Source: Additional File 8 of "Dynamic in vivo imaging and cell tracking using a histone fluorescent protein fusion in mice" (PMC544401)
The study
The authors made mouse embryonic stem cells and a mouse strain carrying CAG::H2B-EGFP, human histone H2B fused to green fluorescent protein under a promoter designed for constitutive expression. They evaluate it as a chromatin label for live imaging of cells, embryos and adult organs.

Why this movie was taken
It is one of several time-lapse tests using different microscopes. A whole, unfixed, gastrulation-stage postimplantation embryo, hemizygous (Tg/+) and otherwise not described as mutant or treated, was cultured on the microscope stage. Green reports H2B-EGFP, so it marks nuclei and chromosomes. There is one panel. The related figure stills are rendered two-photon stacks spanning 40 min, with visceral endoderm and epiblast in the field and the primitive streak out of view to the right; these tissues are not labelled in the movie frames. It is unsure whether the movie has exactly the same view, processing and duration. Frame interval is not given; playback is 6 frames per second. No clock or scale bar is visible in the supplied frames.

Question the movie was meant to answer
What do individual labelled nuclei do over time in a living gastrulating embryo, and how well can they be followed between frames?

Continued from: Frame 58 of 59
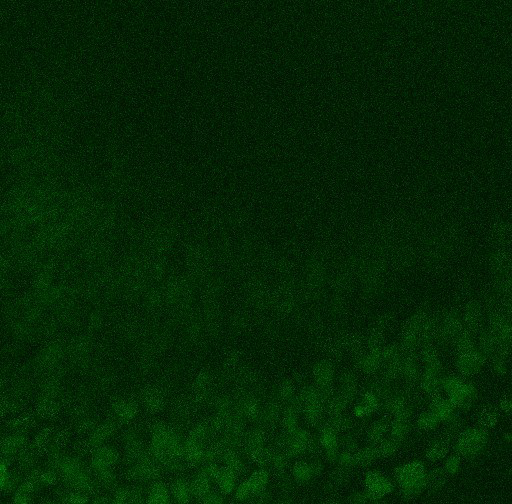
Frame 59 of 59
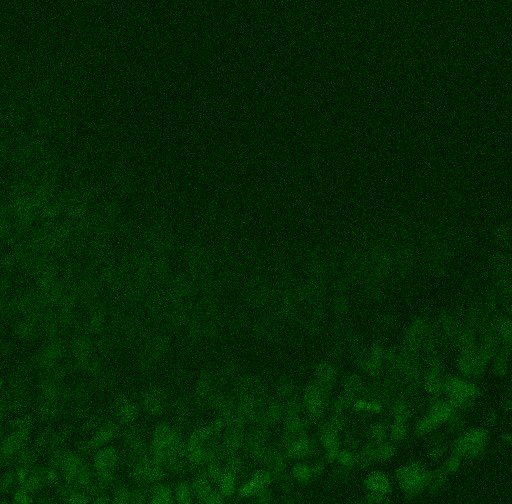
An epiblast-like cell inward of the gap is probably aligning its chromosomes. Where it last showed a small bright piece beside a faint arch, it now has a narrow, knobbed chromatin bar, while its neighbours keep their places. A spindle gathering prometaphase chromosomes into a plate seen edge-on would do this in one step. This shifts my earlier either-or reading of this cell toward prometaphase and away from apoptotic fragmentation, though a thin cut through two fragments lying end to end could look similar. The movie ends before any sister sets could separate.

Near the rim, a broad curved mass resolves into two smooth, blurred shapes with a dark gap. These are more likely touching interphase nuclei than anaphase, since their chromatin is not condensed.

Overall, H2B-EGFP reveals mitotic stages in individual cells of this living embryo, but crowding and the drifting section limit tracking, so most divisions are caught only in part.

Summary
In this living gastrulating embryo, H2B-EGFP stays on DNA throughout the cell cycle, so each cell reports its chromatin state while its membranes stay dark. Most cells are in interphase in any frame, with smooth nuclei packed in a curved epithelium, probably epiblast, and a layer probably of visceral endoderm outside it. Real time is unknown, so I use frame numbers.

By frame 13, two facing pairs of compact chromatin bars deep in the tissue relax into ovals, probably sister nuclei in telophase. One cell in the flank row is followed from a smooth interphase nucleus (frame 10) through a ring and plate (12–13) to anaphase (14) and a decondensing inner daughter (17–18). Two other flank cells probably enter anaphase at frames 8 and 19. A rim cell passes from frayed chromosomes (30) through a plate (32) to anaphase (33–36), and a cell just inside the rim separates its chromosomes at frames 40–41. Deeper cells probably do so at frames 31 and 49. Plates formed by frame 45 on the flank and at the tip are lost before an outcome. The imaged level keeps shifting through the wall, and by frames 58–59 most nuclei have dimmed or left. This loss does not show death, and no net tissue growth or cell migration can be established.

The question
The movie answers it partly. Individual nuclei mostly stay in interphase and hold their neighbour order, while some cells condense, align and separate their chromosomes. Frames 10–18 show this best, supported by frames 29–36 and 38–41. In cells followed throughout, first coarsening to separated sisters takes about three to four frames, so a division is sampled only a few times.

Tracking works for several consecutive frames in well-spaced nuclei at the flank and rim, and for distinctive mitotic figures. It fails in the crowded, dim interior and at depth jumps such as frames 6, 37–38, 46–47 and 50. Most divisions are therefore incomplete, often with one daughter lost, and no cell can be followed through a full cycle. Without a frame interval, mitotic duration cannot be given in minutes.

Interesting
1. Division direction differs by place. Flank-row cells separate their chromosomes across the wall, along the long axes of neighbouring nuclei (clear at frame 14, probable at 8 and 19), while the rim cell and the one just inside it separate roughly along the rim (33 and 40). Spindles may follow cell shape or layer: E6.5 epiblast often divides steeply to its surface [PMC3704669], whereas dividing within the sheet would keep both rim daughters in the outer layer. I am confident of the directions in view, but not of a rule from so few cells. Three-dimensional stacks with membrane and spindle-pole markers would test it.

2. Mitotic figures occur both near the rim and deeper in the wall (frames 20, 34, 50). The outer layer may be proliferating alongside epiblast, or some epiblast cells may divide away from the cavity. I am moderately sure of the spread, but unsure of the layers. Live visceral endoderm and apical-junction reporters would distinguish these.

3. Mitoses seem to cluster: two deep pairs reach telophase together (frames 7–13), and several nearby flank cells are in mitosis within frames 5–20. Related or neighbouring cells may share cell-cycle timing, as concerted divisions have been reported in E5.5 visceral endoderm [PMC6553843], but chance and a favourable section are quite possible, so my confidence is low. Clonal labelling with a cell-cycle reporter, compared with randomly chosen neighbours, would test it.

